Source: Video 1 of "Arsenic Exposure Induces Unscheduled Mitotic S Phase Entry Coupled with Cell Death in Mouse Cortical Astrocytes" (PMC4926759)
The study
The authors culture astrocytes from the cerebral cortex of newborn (postnatal day 1-2) Fucci transgenic mice, expose them to sodium arsenite (NaAsO2) at 0, 1, 2 or 4 µM, and use live imaging to test whether it affects the cell cycle and cell survival.

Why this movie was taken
It is the control, labelled "Control" (0 µM NaAsO2), for comparison with the exposed cultures. Cells were serum starved for 3 days to synchronise the cell cycle, then returned to medium with 10% serum. Red (pseudocolour) is mKO2 fused to part of hCdt1, a marker of G1 phase; green is mAG fused to part of hGeminin, a marker of S, G2 and M phases; yellow is overlap of the two. Single merged fluorescence panel, background removed, 20x objective. Images were taken every 2 h, from 1 to 73 h after the start of exposure; the usable frames here run from 19:00 to 45:00 on the printed clock (hours). No scale bar is shown.

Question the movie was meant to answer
Without arsenite, how do the red and green signals and the number of cells showing each change over time after synchronisation?

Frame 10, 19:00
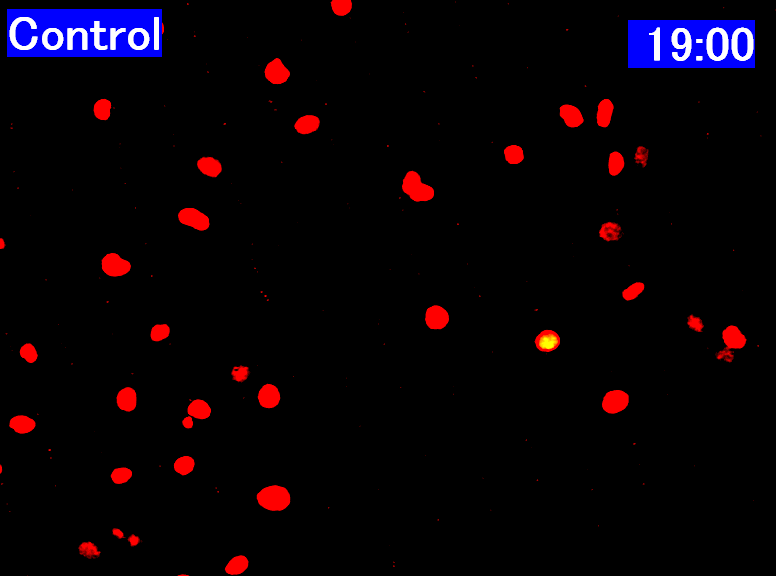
These cultured cortical astrocytes report their own cell-cycle position through two protein fragments that are destroyed at opposite phases. In G1, APC/C-Cdh1 degrades the hGeminin fragment while mKO2-hCdt1 builds up in the nucleus. Once S phase begins, SCF-Skp2 removes hCdt1, and mAG-hGeminin accumulates until mitosis. As known from other cells, serum withdrawal parks cells in G0/G1. Returned growth factors then drive cyclin D-CDK4/6 activity, Rb phosphorylation and E2F transcription, which carry cells into S phase. This control asks how that re-entry unfolds without arsenite, and how many cells survive it.

At 19 h, nearly the whole visible population is still in G1 or quiescence: roughly three dozen scattered nuclei carry hCdt1, and none shows hGeminin alone. hCdt1 cannot separate resting cells from those already advancing through G1. One nucleus holds both reporters, with hGeminin filling its interior, so this cell is probably crossing from G1 into S and has not yet cleared its hCdt1. Several nuclei have weak, patchy hCdt1, which could mean early loss or slow accumulation, or merely signal close to the background cutoff. A few small labelled bodies may be shrunken or fragmented nuclei, but one frame cannot establish death. Cells lacking both reporters would be invisible here.

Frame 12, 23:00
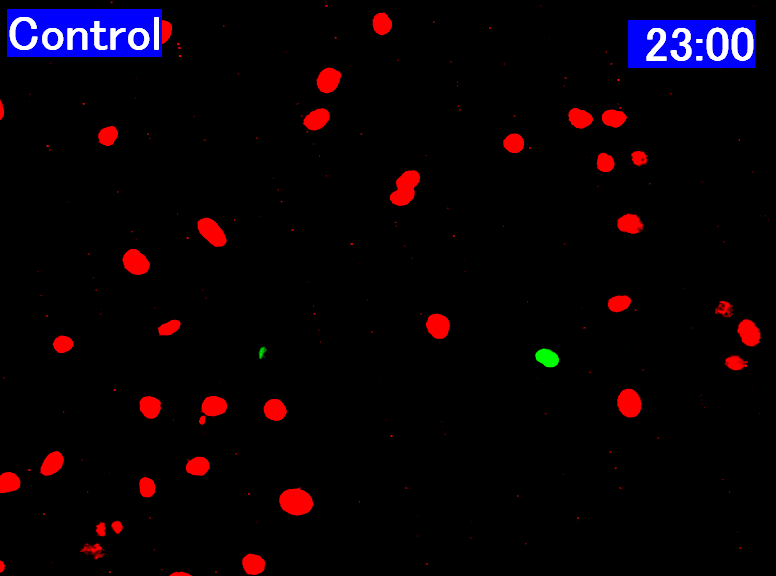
The first astrocytes are now entering S phase, one at a time, while most of the population remains in G0/G1. The double-labelled nucleus kept both reporters at 21 h but by 23 h holds only hGeminin, confirming the G1/S crossing suggested earlier. SCF-Skp2 has probably cleared its hCdt1 within about two hours, while inactive APC/C-Cdh1 lets hGeminin persist.

A second cell, probably the patchy nucleus in the lower cluster, lost hCdt1 by 21 h, and weak hGeminin rises close by at 23 h. Another nucleus went from full to patchy hCdt1 and then dropped from view. It may be in the unlabelled gap of early S phase, though signal cutoff, departure or death are alternatives.

Weak hCdt1 does not always mean loss: several patchy nuclei fill in over the same four hours, so some cells are still accumulating it. Only two of more than thirty labelled cells have reached hGeminin, so serum re-entry is staggered despite synchronisation. No mitosis is visible, nor is one expected this soon after S-phase entry.

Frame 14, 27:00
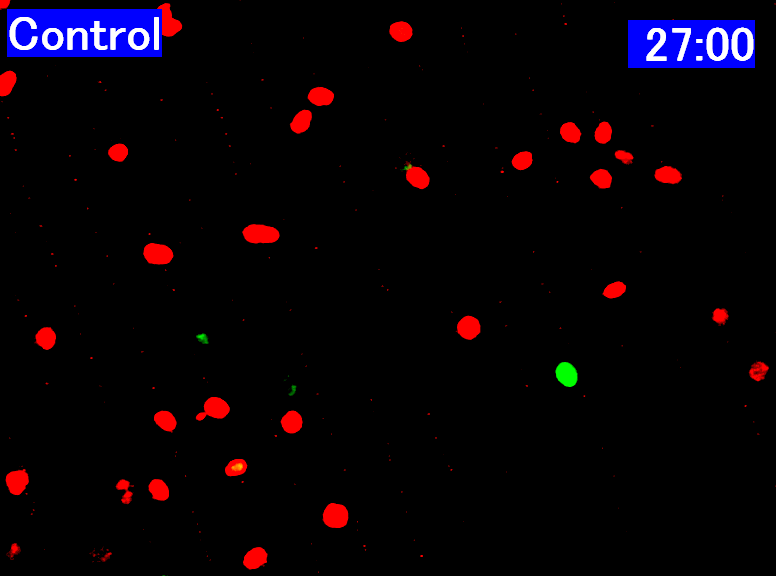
More astrocytes are reaching the G1/S boundary, still one by one. One small elongated nucleus narrows and roughens in hCdt1 at 25 h, and by 27 h patchy hGeminin occupies about the same place, so this cell probably swapped reporters within two hours. A nucleus in the lower cluster gains central hGeminin while keeping hCdt1: APC/C-Cdh1 has probably switched off before SCF-Skp2 clears hCdt1.

In the touching pair, one nucleus turns patchy and then leaves only a speck carrying both reporters, while its neighbour stays in G0/G1. A large nucleus on the opposite side loses hCdt1 between 25 and 27 h with no hGeminin yet, which fits early S phase, although death or detachment cannot be excluded.

The weak hGeminin cell I described as rising only fluctuates near the cutoff, so its S-phase entry remains uncertain. The established hGeminin cell persists, consistent with S/G2. No division is visible.

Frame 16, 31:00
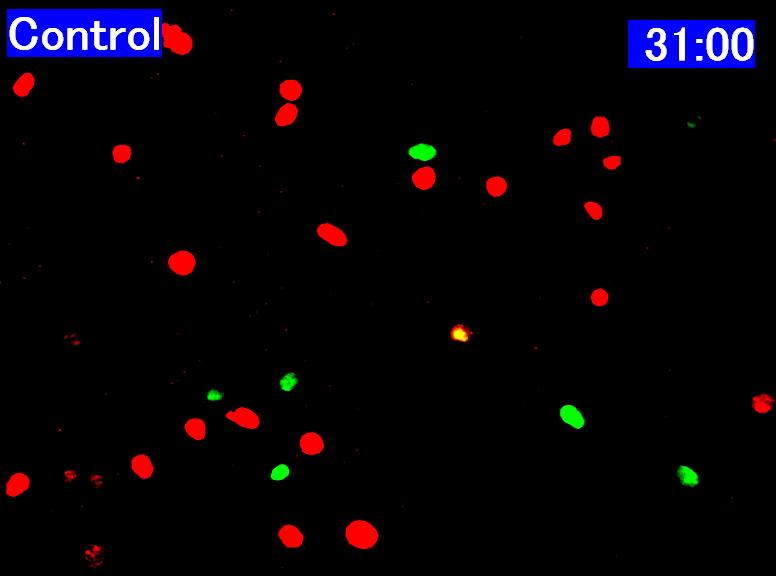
S-phase entry is picking up: six astrocytes now hold hGeminin alone, against one strong and two weak at 27 h, though most labelled nuclei remain in G0/G1. The double-labelled cell in the lower cluster shows the order clearly. Its hGeminin spreads through the nucleus by 29 h while hCdt1 persists, and by 31 h only hGeminin is left. APC/C-Cdh1 therefore probably switched off before SCF-Skp2 finished clearing hCdt1. In the touching pair, the cell reduced to a speck builds a full hGeminin nucleus, so it was in transition, not dying.

The large nucleus that went dark by 27 h probably takes the other order: near its last position faint hGeminin appears at 29 h and fills most of a nucleus by 31 h. Its hCdt1 was gone before hGeminin reached the visible level, so a dark interval can be early S phase and need not mean death.

The fluctuating hGeminin cell now brightens steadily, making its S-phase entry more likely; the elongated cell brightens, then weakens again. A large central nucleus starts switching after 29 h and carries both reporters by 31 h.

Several other nuclei lose hCdt1. One at the edge of a cluster leaves only faint hGeminin nearby; another vanishes unlabelled, so early S phase, departure or death all remain possible. No division is visible.

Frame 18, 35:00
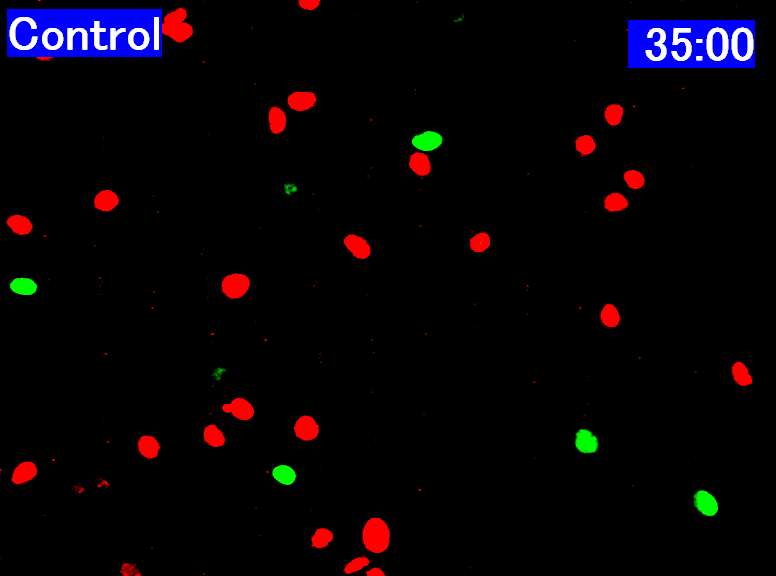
The strongly labelled S/G2 astrocytes are holding their course, while weaker hGeminin signals come and go. The four strongest hGeminin nuclei persist, and the dimmest of them fills out, so APC/C-Cdh1 probably stays inactive as those cells replicate DNA. A fifth strong hGeminin nucleus moves in from the edge, so it adds to the count without being a new S-phase entry. A trace of hGeminin at the upper edge from 33 h may be another early-S cell.

The central double-labelled cell clears hCdt1 by 33 h, the expected order, but its hGeminin is then weak and is below detection by 35 h. Above the lower cluster, one hGeminin nucleus breaks into uneven patches at 33 h and is gone by 35 h, and its neighbour dims. Mitotic exit is possible there: APC/C destroys hGeminin as cells divide, and late-M and early-G1 cells are known to be dark with both reporters [PMC4178124], so missing daughters two hours later are no evidence against it. Signal below the cutoff, detachment or death remain alternatives. The weak hGeminin cell at upper right is not shown to be lost, because it was moving under the printed clock.

A faint hGeminin patch appears at 35 h below the upper-left pair of hCdt1 nuclei, where no labelled nucleus had just been, possibly an unlabelled cell in S phase. One patchy nucleus refills with hCdt1, and most labelled cells remain in G0/G1.

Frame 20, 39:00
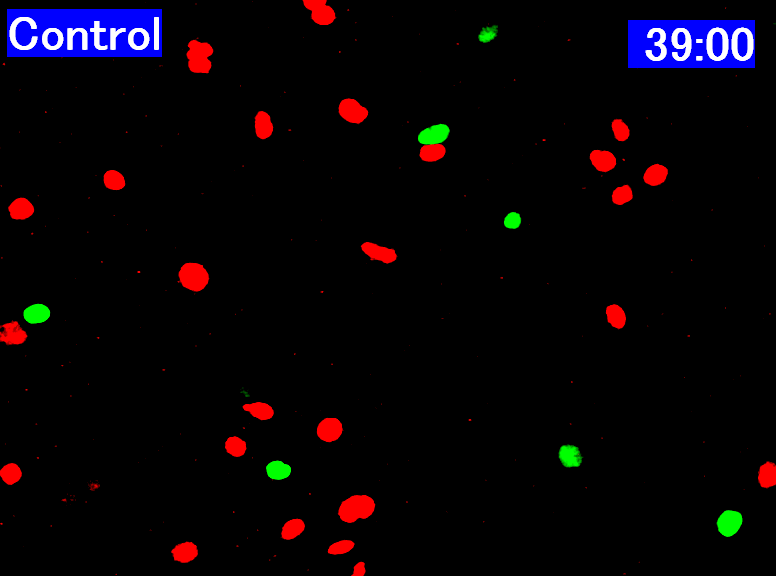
S-phase entry continues one cell at a time. A small astrocyte right of the central elongated nucleus makes a fast, clear switch: at 35 h it held hCdt1 with only a speck of overlap, by 37 h it held hGeminin alone, and at 39 h its hGeminin still fills a compact nucleus. SCF-Skp2 probably cleared hCdt1 within two hours of APC/C-Cdh1 switching off. Near the upper edge, a faint hGeminin nucleus brightens in both steps, consistent with early S phase. At upper right, a fuller hGeminin nucleus emerges from beneath the printed clock at 37 h, probably the weak cell seen heading there at 33 h; by 39 h it has left view.

Other weak signals do not last. The patch below the upper-left pair is gone by 37 h, and the patch above the lower cluster rises, then falls to a trace. Failed entry, signal near the cutoff and exit through mitosis into dark early G1 would look alike here. One left-hand nucleus loses hCdt1 by 37 h with no hGeminin by 39 h, so early S phase, detachment or death remain open.

Most cells stay in G0/G1, and one patchy nucleus refills with hCdt1. The five strong hGeminin cells persist, consistent with S/G2. The elongated and bilobed hCdt1 nuclei are probably deformed or overlapping, not dividing.

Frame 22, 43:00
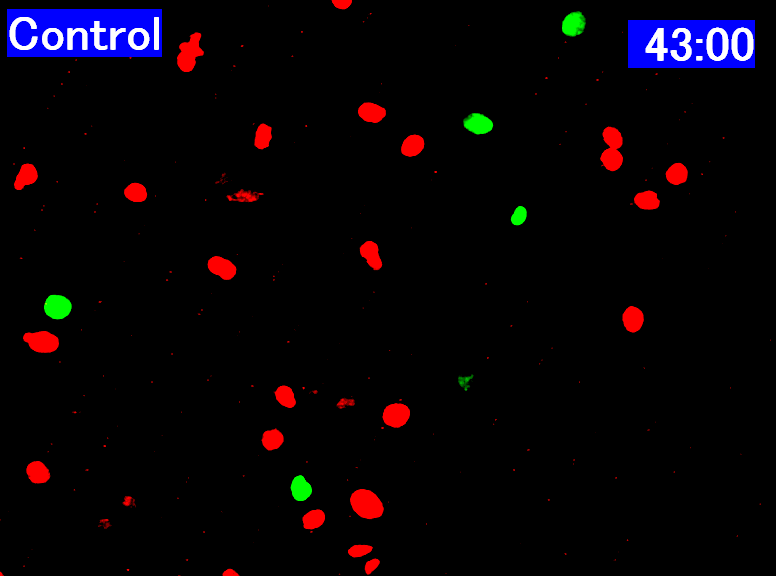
The leading S/G2 astrocyte has probably divided, while entry from G1 pauses: no hCdt1 nucleus is seen swapping reporters over these four hours. The lower-right cell that was the first to switch had carried hGeminin for about 20 h, enough for S and G2, and loses all of it between 39 and 41 h. Abrupt loss fits APC/C destroying hGeminin at mitosis, and newborn cells would be dark until hCdt1 rebuilds, so absent daughters do not count against it; death or detachment remain possible. The other lower-right hGeminin cell was approaching the edge and probably migrated out.

The early-S candidate near the upper edge now fills its nucleus with hGeminin, so sustained APC/C-Cdh1 inactivity is more likely there, and the small fast-switching cell keeps its hGeminin. A weak hGeminin patch appears centrally at 43 h, close to where the central cell cleared hCdt1 by 33 h and then dimmed. It may be that same cell resuming, or another unlabelled one entering S phase.

Elsewhere hCdt1 rises. The patchy left-hand nucleus refills by 41 h. Two faint neighbours emerge together at upper left, and two traces emerge above the lower cluster, where an hGeminin nucleus faded eight to ten hours earlier relative to 43 h. This timing and pairing suggest newborn sister cells accumulating hCdt1 in G1, more firmly above the cluster, where the lost hGeminin nucleus lay close by. No division itself is visible.

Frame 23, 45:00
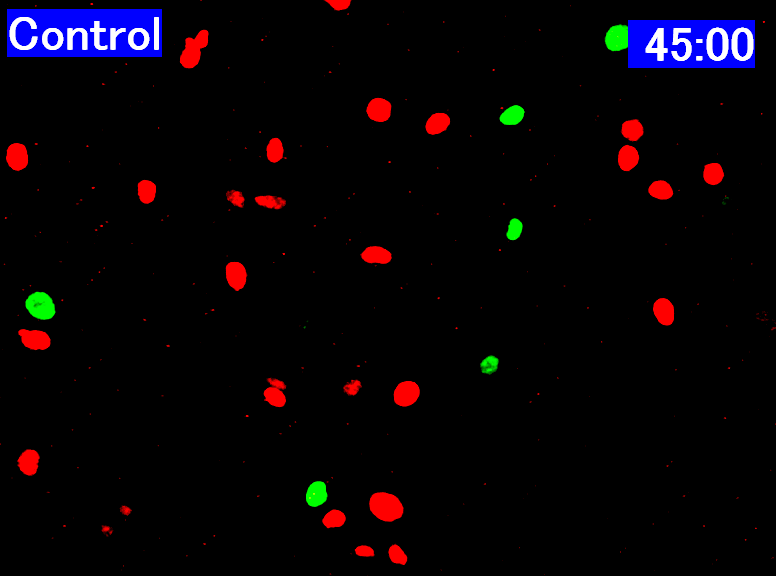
One more astrocyte probably commits to S phase while others look like new G1 cells. The weak central hGeminin patch brightens and rounds into a nearly filled nucleus, so APC/C-Cdh1 has probably switched off there long enough for hGeminin to build up. Whether this is the central cell that lost hCdt1 earlier or a different unlabelled cell is open. The other five hGeminin nuclei persist, consistent with prolonged S/G2. The left-hand one is now about 1.7 times its labelled area at 35 h, which fits nuclear growth as DNA replicates, although rising signal also widens the detected area.

Above centre-left, the two weak neighbours gain hCdt1 in step, and above the lower cluster the two traces become distinct patchy nuclei that have moved apart. Both pairs fit sister cells refilling hCdt1 after a mitosis that fell in the dark interval, although no division was seen and unrelated cells accumulating hCdt1 in G0/G1 would look similar.

The lower of two full hCdt1 nuclei beside the lower cluster disappears between 43 and 45 h. The patchy nucleus now touching its upper partner had already begun as a trace at 43 h, so it is probably a different cell. The lost nucleus shows no hGeminin, which leaves early S phase, detachment or death. The bilobed central nucleus becomes a single oval, supporting deformation rather than division.

By 45 h, most labelled cells remain in G0/G1, so serum re-entry is still asynchronous.

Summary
APC/C-Cdh1 keeps hGeminin low in G0/G1, when hCdt1 accumulates. At S-phase onset SCF-Skp2 removes hCdt1 [PMC10958192], and hGeminin rises as APC/C-Cdh1 switches off. After starvation, serum is expected to push astrocytes through cyclin D-CDK4/6, Rb and E2F, although none of these is imaged. At 19 h about three dozen nuclei carried hCdt1 and one carried both reporters; by 23 h that cell held only hGeminin. Switching then came cell by cell. Some nuclei kept hCdt1 while hGeminin spread; at least one probably passed through a dark gap first. Six cells held hGeminin alone at 31 h, eight to ten including weak ones at 33 to 37 h, about seven at 39 h and six at 45 h. The first cell kept hGeminin for about 20 h and lost it between 39 and 41 h. No dividing figure was seen at two-hour sampling, but division is the best reading of several losses: late-M and early-G1 cells are dark with both reporters [PMC4178124], and from 41 to 45 h two neighbouring pairs of nuclei refilled hCdt1 together. One pair lay where an hGeminin nucleus had faded after 33 h. Most labelled cells stayed in G0/G1, so starvation did not produce a synchronous wave. Survival cannot be read, because disappearing nuclei have several explanations.

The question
Answered for the reporters, partly for cell number. Without arsenite, hCdt1-labelled nuclei fall from roughly three dozen at 19 h to about 25 at 31 to 39 h and about 27 at 45 h. hGeminin-only nuclei rise from none at 19 h to one strong and two weak at 27 h, five strong and three weak at 35 h, about seven at 39 h and six at 45 h; overlap is brief and involves few cells. The rest of the same file completes the wave. No hGeminin appears through 17 h, while hCdt1 nuclei rise from about 30 to 38. After 45 h hGeminin falls to none at 55 h, and hCdt1 nuclei climb to about 50 from 61 h, with one or two hGeminin cells later. Where the first hGeminin cell was lost, two hCdt1 nuclei appear close by at 49 h; the lower-cluster hGeminin cell, lost after 47 h, is followed by a patchy signal at 55 h that resolves into two joined nuclei by 59 h. The dark interval is thus about 6 to 10 h. Division probably accounts for part of the rise, though cells also cross the field edges. Counts are approximate, because weak signals sit near the cutoff, neighbours overlap and the printed clock hides cells. A single field per dose cannot establish arsenite's effect.

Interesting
First, some weak hGeminin signals fade without hCdt1 returning at once. The central cell fades after 33 h, and hGeminin comes up near the same place at 43 h, so a delayed or weakly reported S phase is possible rather than an aborted one; another cell moving in is the alternative. Confidence is low; EdU pulses, a constitutive nuclear marker and unthresholded intensities would separate these.

Second, touching neighbours differ in phase. One of the pair near the upper centre holds hGeminin from 29 h while its partner keeps hCdt1. Shared serum and contact therefore do not set entry alone; inherited p27 or CDK2 activity might. The difference is fairly certain, the cause a guess. A CDK2 sensor with lineage tracking from before starvation would test it.

Third, a small hCdt1-positive body beside one nucleus near the lower cluster is almost separate at 19 h, joins it as a lobe by about 27 h and is no longer distinct at 43 h. This favours a nuclear bleb or reversible lobe over a free micronucleus, although an overlapping weak nucleus is not excluded. Confidence is low to moderate; H2B imaging with lamin B1 staining would decide.

